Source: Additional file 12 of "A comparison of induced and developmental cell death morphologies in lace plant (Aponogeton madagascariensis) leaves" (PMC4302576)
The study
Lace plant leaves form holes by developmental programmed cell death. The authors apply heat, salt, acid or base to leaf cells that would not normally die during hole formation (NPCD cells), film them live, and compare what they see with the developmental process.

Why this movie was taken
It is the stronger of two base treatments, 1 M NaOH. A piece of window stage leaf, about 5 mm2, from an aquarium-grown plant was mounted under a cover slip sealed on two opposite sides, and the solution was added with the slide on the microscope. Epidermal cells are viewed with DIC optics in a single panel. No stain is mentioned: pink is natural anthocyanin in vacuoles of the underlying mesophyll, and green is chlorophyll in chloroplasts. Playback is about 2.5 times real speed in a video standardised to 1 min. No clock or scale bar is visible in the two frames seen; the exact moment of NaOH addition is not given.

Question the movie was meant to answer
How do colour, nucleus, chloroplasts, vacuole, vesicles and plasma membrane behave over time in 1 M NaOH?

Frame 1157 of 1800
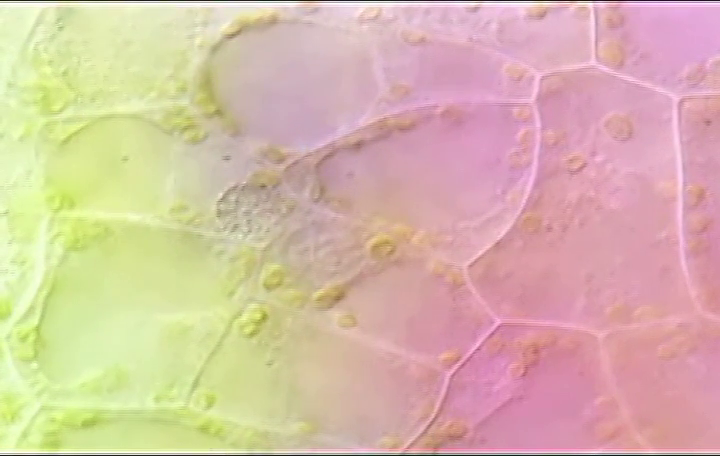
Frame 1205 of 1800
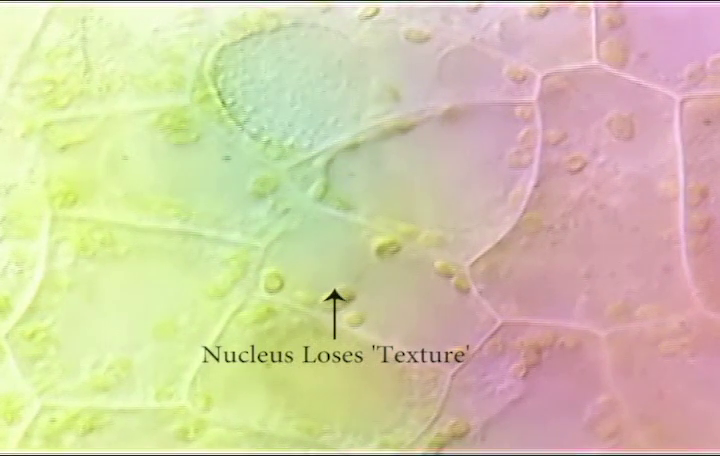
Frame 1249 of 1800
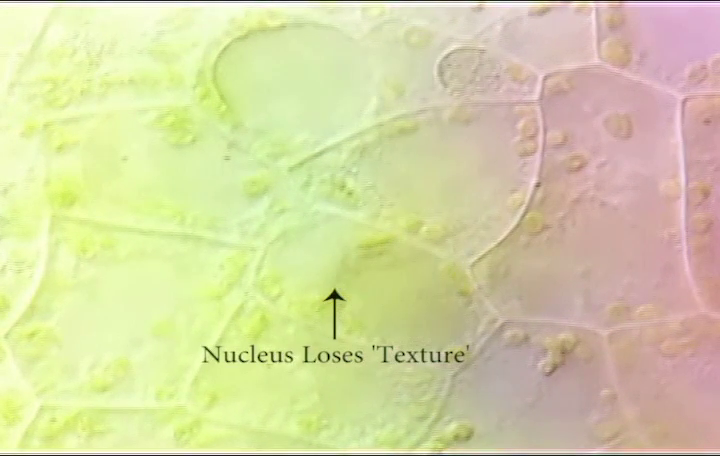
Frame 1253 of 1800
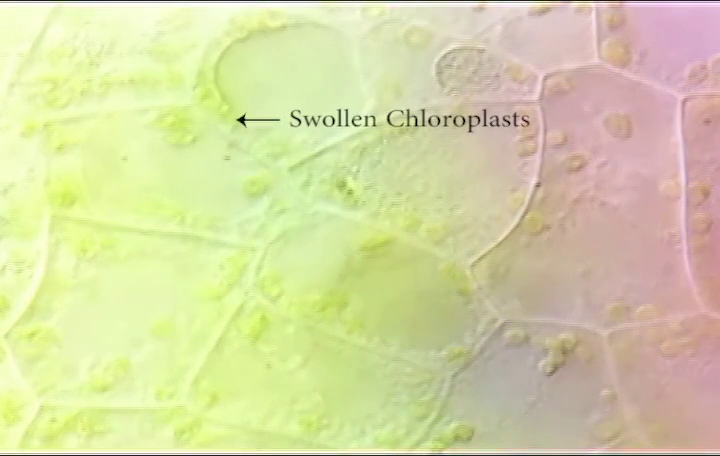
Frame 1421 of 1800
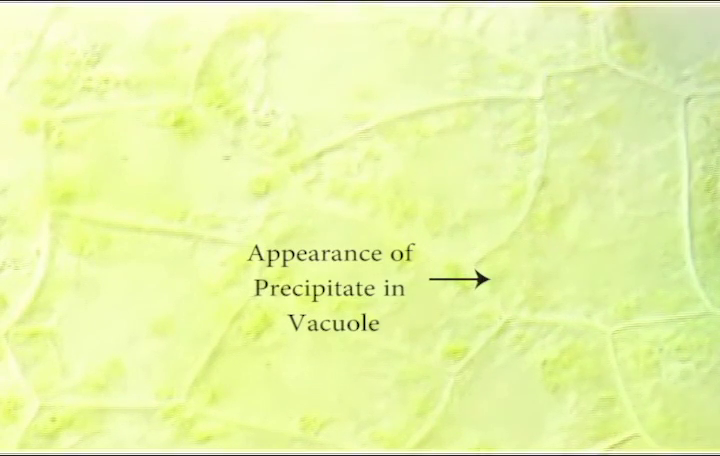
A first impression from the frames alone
Transient vacuolar precipitate switches on within one compartment and then redissolves. Seen: whole compartments turn granular, stop sharply at their borders and clear within seconds (left cells at 1129 and clear at 1157, central cell at 1232 and clear at 1249, large neighbour near 1335 and clear by 1386). The movie's label names the precipitate but not its clearing. Inference: sap solutes, such as protein, protein-phenolic complexes or calcium and magnesium salts, pass through a window of insolubility as pH climbs. The sharp borders suggest that loss of a compartment's own barrier triggers it. Vesiculation of membrane followed by saponification remains possible.

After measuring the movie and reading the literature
Strong alkali makes vacuole granules appear, then vanish
In one film of lace plant leaf cells in strong alkali, all 13 vacuoles or vesicles measured filled with fine granules for roughly one to two and a half seconds and then lost most or all of them; why they come and go was not tested.

No test here identifies the granules, their pH or the state of the membrane. Those parts of the account are inference.

What is seen is clear. As 1 M NaOH crosses this one piece of leaf, 13 of 13 measured vacuolar compartments become granular for 9-30 file frames, about 0.75-2.5 s at the stated speed, and then lose texture. Eleven clear nearly fully and two only partly. Eight lose at least 85% of the peak in one kept-frame step; five clear more gradually. Walls and plastids stay sharp. In all three compartments tested the granular texture rearranges far faster than comparison areas, so a fixed pattern or focus shift is unlikely.

The timing adds detail but is less secure. In three of four compartments tested, onset is more spread across the compartment than clearing; in the large right cell there is no difference. In that cell, three compartments clear at separate times, pointing to the tonoplast or vesicle membrane as the controlling barrier. Outlines are visible after clearing in three compartments, so clearing is not simply visible collapse, although the edge-contrast values overlap those before granules appeared.

In 30 mM NaOH, precipitate appears in round vacuoles and is still there at the end in both cells measured. That film is about 18 times faster, so a brief pulse might be missed. In 12 M HCl, filmed with comparable resolution, granularity does not clear. None of the five other movies shows the full pulse, and no second 1 M film exists.

The best account is a window of insolubility for sap protein or protein-phenolic material. A blue drop at clearing beyond neighbour and drift supports further alkalinisation in four of eight compartments and fails in the other four. Lost scattering could also explain it. Membrane fragments later saponified, and leak-driven dispersal, are not excluded. Simple calcium or magnesium salts fit poorly, as more base should not dissolve them. The first reader's claim that barrier loss triggers precipitation is untested.

The source paper (opened) reports the precipitate before collapse. In the passages read it does not report clearing, and Figure 4 shows only start and end. Limited open-archive searches found no match, though old physiology literature could contain it. What remains new is the clearing, its duration and the contrast with weaker base. It is real, modest in interest, and possibly ordinary solubility chemistry in dying cells.

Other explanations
1. Membrane vesiculation, then saponification (about 20%). For: strong base attacks lipid; no lipid stain. Against: granules seem to fill the lumen while the outline is visible; in 30 mM, particles form in the lumen of a round vacuole. Not excluded.
2. Tonoplast leak or rupture disperses the granules (about 15%). For: 8 of 13 clear abruptly; the paper puts precipitate just before collapse. Against: outlines seen after clearing in 3 compartments; 30 mM collapse does not disperse clumps. A leak without visible collapse is not excluded and could be the step that lets in the dissolving alkali.
3. Simple Ca/Mg salts (about 5%). Against, from established chemistry: hydroxides or carbonates should not redissolve in more base. Not tested with a chelator.
4. Movement out of focus or sedimentation (about 3%). Against: loss across whole compartments while walls stay sharp.
5. Video artefact (about 2%). Against: 13 separate places, ordered over about 210 frames; comparison areas correlate 0.86-0.98 at lag 6. Near-repeated frames affect timing only.

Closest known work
Nearest opened: PMC4302576 (source). Same: precipitate appears in vacuoles before collapse. New: that it clears (13 of 13 transient, 11 near-complete), its duration, and the contrast with 30 mM.
PMC3466136 (opened by keyword): lace plant developmental death; organelle aggregates moving in vacuoles until tonoplast rupture. No alkali, no dissolution.
Not opened, openings only: PMC8433588 (protein droplets phase-separating in seed vacuoles); PMC5387179, PMC1781452, PMC9273883 (anthocyanic vacuolar inclusions); PMC6271565 (tannins removed from extracts by alkaline ethanol precipitation).
Memory only, untested: nineteenth-century reports of sap granulation in living cells by ammonia or caffeine; checks did not find them in the open archive. "Not found in print" means not found in this limited search.

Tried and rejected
Two automatic pulse detectors were not specific: in a check the acid and 30 mM films scored as high as main or near it (other1 0.29, other2 0.44, main 0.29 of blocks); a check also fires in water control. Cross-movie statements therefore rest on viewing, with a check's 70-block cluster only supporting. (Movie folders: other1 = file 10, other2 = file 11, other5 = file 2, other11 = file 8, other12 = file 9; the 0.44 is the sheath film, and HCl file 8 scored 0.00.) Captions corrupted first rectangles for topC and ctr, windowed out; 30 mM texture between about 1561 and 1740 not used. Granule coarsening: no consistent trend, not claimed. Colour step at onset: not seen above drift in most compartments. Clearing equals visible tonoplast collapse: rejected, outlines remain in 3 compartments. Edge-contrast numbers overlap pre-granule values and are weak.

